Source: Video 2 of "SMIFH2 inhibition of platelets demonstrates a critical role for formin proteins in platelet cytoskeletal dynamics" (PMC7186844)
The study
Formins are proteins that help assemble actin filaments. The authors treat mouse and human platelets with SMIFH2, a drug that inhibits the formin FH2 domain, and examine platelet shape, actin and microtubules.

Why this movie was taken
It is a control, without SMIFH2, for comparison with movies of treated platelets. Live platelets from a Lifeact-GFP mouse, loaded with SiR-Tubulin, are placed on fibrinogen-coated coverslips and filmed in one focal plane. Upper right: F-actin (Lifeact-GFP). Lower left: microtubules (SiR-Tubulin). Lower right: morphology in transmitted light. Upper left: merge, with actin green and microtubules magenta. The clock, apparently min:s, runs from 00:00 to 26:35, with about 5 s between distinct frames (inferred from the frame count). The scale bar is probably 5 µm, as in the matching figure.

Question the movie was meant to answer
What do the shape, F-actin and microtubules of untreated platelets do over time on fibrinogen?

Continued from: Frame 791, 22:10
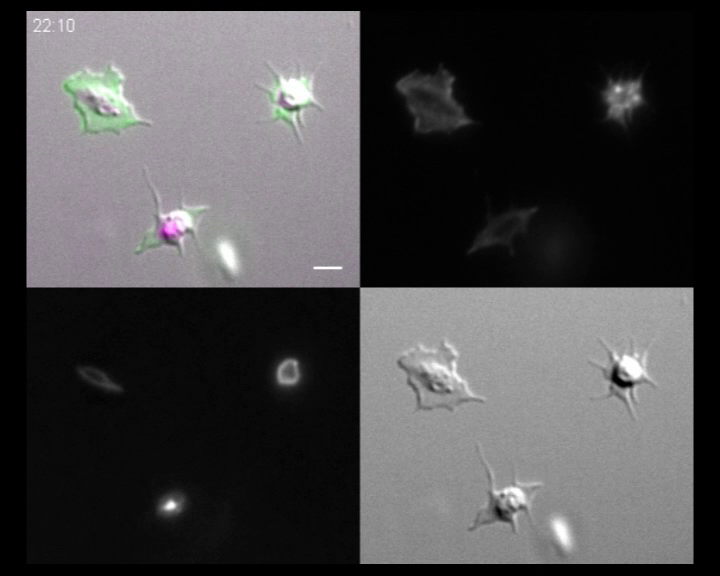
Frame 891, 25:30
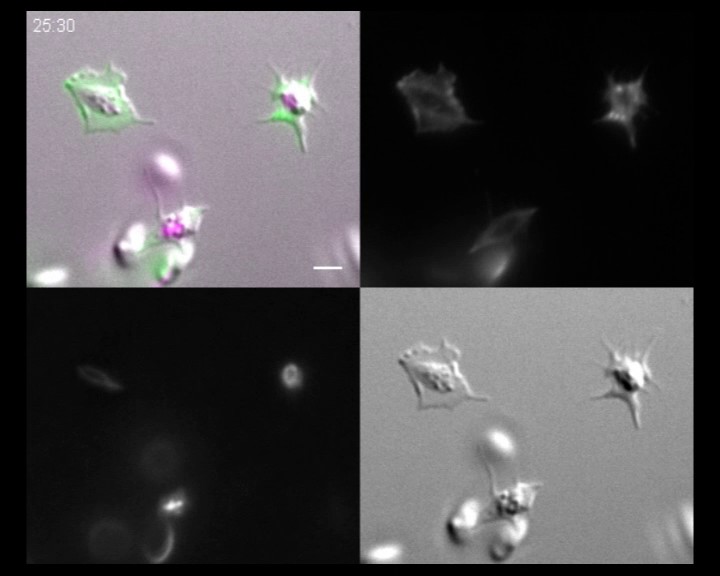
The third platelet now starts the switch from spikes to sheets, a little over eight minutes after its first actin focus. Until 24:20 it stays a spiky star. From about 24:40 membrane joins the bases of its lower spikes, and by 25:30 the longest spike reaches further and Lifeact-GFP is strong in this web, with foci lining its upper edge, probably where nodules are giving way to Arp2/3-built sheet. Its marginal band tightens gradually into a smaller ring, so compaction continues after the 21:30 to 22:10 contraction and sheets again form without band expansion.

The second platelet's centre, which already showed a few bumps, becomes distinctly bumpier by 24:50, as the first one's did, suggesting that its body is thinning further over its granules. Its tubulin mass becomes elongated and less rounded by 25:30, perhaps from refolding.

Several platelets pass close to the second or overlap it from 24:50, one with a curved-line band and Lifeact-GFP bright at one end. Fibrinogen bridging or released ADP could recruit them, but others are drifting through too, so attachment is unproven. The first platelet holds its shape and band.

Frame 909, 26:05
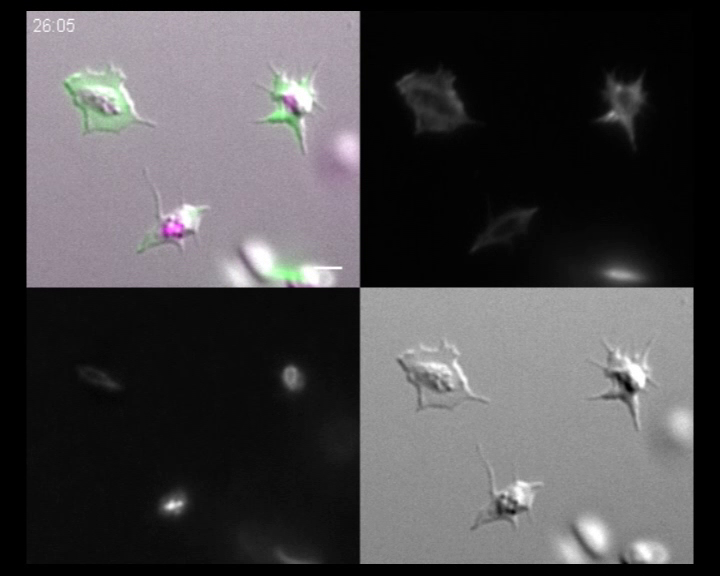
The platelets that gathered around the second one do not attach: they move off from 25:40 and are clear of it by 25:55 to 26:05. Recruitment by fibrinogen bridging or ADP, raised at 25:30, therefore gains no support. Several bodies remain close together as they drift away, perhaps loosely associated or simply carried by the same flow. Another passes the third platelet's long lower spike at 25:55, its band turning from ring to line, and leaves too. Nearness to an activated platelet is thus not enough for firm capture here.

The third platelet continues its slow switch from spikes to sheets. Lifeact-GFP fades from the bright foci above the web and the centre darkens, while the web and its side spike stay bright. As in the first platelet, actin is probably shifting from nodules to marginal sheet and bundles. The web itself widens little, and the small band ring persists.

The second platelet, uncovered again, keeps its long filopodium, webs and compact tubulin mass; the first barely changes.

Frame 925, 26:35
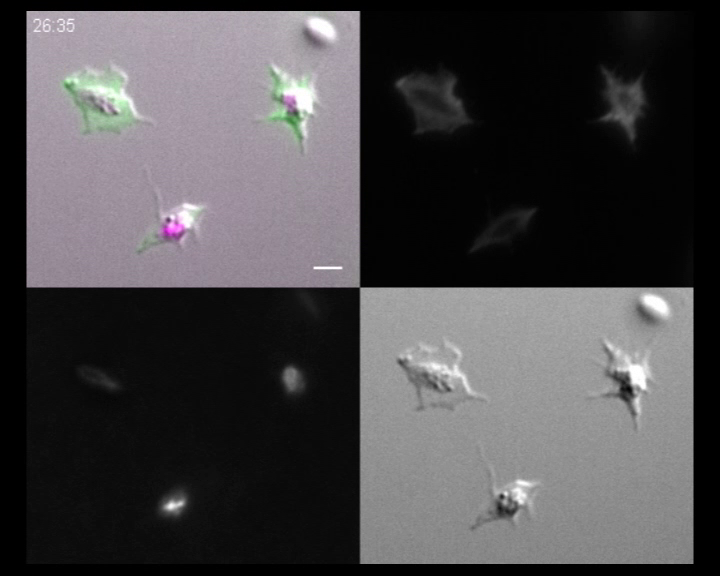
The third platelet extends its switch from spikes to sheets to a second site. By 26:30 its upper corner, opposite the lower web, becomes a broader, pointed projection rich in Lifeact-GFP, probably as sheet fills around a filopodium. The lower web dims slightly, leaving F-actin more evenly spread between the two sides. Its band stays a small, compact ring. The hollow looks less open at 26:35, and some fine spikes fade, but a slight focus shift could explain both.

The earlier passers-by leave, and another smooth platelet drifts in near the third one's upper spikes, attachment unproven. The first two platelets barely change.

Over the whole control, each anchored platelet went from filopodia and compact actin foci or diffuse signal toward marginal sheets, at very different speeds. None formed a broad circular lamellipodium. Tubulin folded or compacted without clear disassembly: SiR-Tubulin dims greatly, but the first and third platelets lose the same fraction, about 60%, after 16:40 although they activated 16 minutes apart, and neither loop dissolves into diffuse signal. That fits bleaching better than loss of polymer, though the taxane-based probe may favour stability. Formin's contribution can be judged only against the SMIFH2 movies.

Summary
Resting platelets are discs braced by a microtubule marginal band. From other work, fibrinogen engages integrin αIIbβ3, which signals actin to remodel the cell. Three platelets anchored here, at about 00:15, 09:15 and 16:25. Each put out or already bore filopodia within about a minute; in the first and third, Lifeact-GFP gathered in foci, probably actin nodules. Membrane sheets, probably Arp2/3-built, later filled gaps between spikes: by 04:05 in the first, 11:25 to 11:55 in the second and from about 24:40 in the third. The first flattened by 06:55, its granules probably showing through, then nearly stopped widening, although spikes on its margin kept growing and shrinking (15:45, 18:50).

The first platelet's band tipped, folded and settled into an angular loop. The second arrived rounded, with tubulin already a compact mass, so it had probably begun to activate before landing. The third's reopened from an edge-on line into a D-shaped loop by 17:15, then tightened into a small ring. Other platelets passed, mostly smooth with open bands, without firm attachment.

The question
Untreated platelets change from smooth discs into spiky, then partly webbed cells. F-actin goes from diffuse signal or foci to edges, webs and bundles, while microtubules fold or compact without clear disassembly. Frames 00:00 and 06:55 show this in the first platelet; 16:30, 18:50 and 26:35 show it in the third.

The movie answers the question partly. Shape and actin sequences are clear, but only three cells anchored and their timing varied. None formed a broad circular lamellipodium, in keeping with the spiky look reported for mouse platelets on fibrinogen (PMC4458878). SiR-Tubulin dims strongly, but by the same fraction in the first and third platelets and without dissolving, which fits bleaching; a single focal plane and a taxane-based probe still limit conclusions about band stability. The study's other control likewise forms actin foci, folds its band into two loops that persist, and spreads into a sheet. In its two SMIFH2 movies, platelets stay compact with blunt actin protrusions, and tubulin bundles give way to diffuse signal. The contrast suggests that normal spreading and band integrity need an SMIFH2-sensitive activity, probably formins, although SMIFH2 also inhibits myosin (PMC8121067).

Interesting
1. Actin sheets advance while the band stays small or tightens (second platelet; third, 22:10 to 26:35). Spreading may not need band expansion. Confidence is moderate, since the dye may stabilise microtubules. Volumetric imaging with a tagged tubulin, plus myosin or dynein inhibition, would test this and show whether contraction or microtubule sliding folds the band.

2. The third platelet's actin response begins at its nearly stationary end (16:25), its band starts to reopen there (16:40), and spikes surround the cell by 17:30. A local tether may start signalling that then spreads. The order is fairly certain, the cause is not, because tilt affects brightness. Calcium imaging with adhesion-plane (TIRF) microscopy on micropatterned fibrinogen would test it.

3. Webs appear about two minutes after landing in the second platelet but over eight minutes after the first actin focus in the third, where two actin foci hold still for about two minutes (18:50 to 20:45) against a reported median nodule life of 22 s (PMC4458878). The second's head start may explain its speed; stable foci might mark a stalled stage in the third. The timings are clear, their cause speculative. Many cells tracked from before contact, with ADP removed by apyrase and a nodule marker such as vinculin, could separate these.

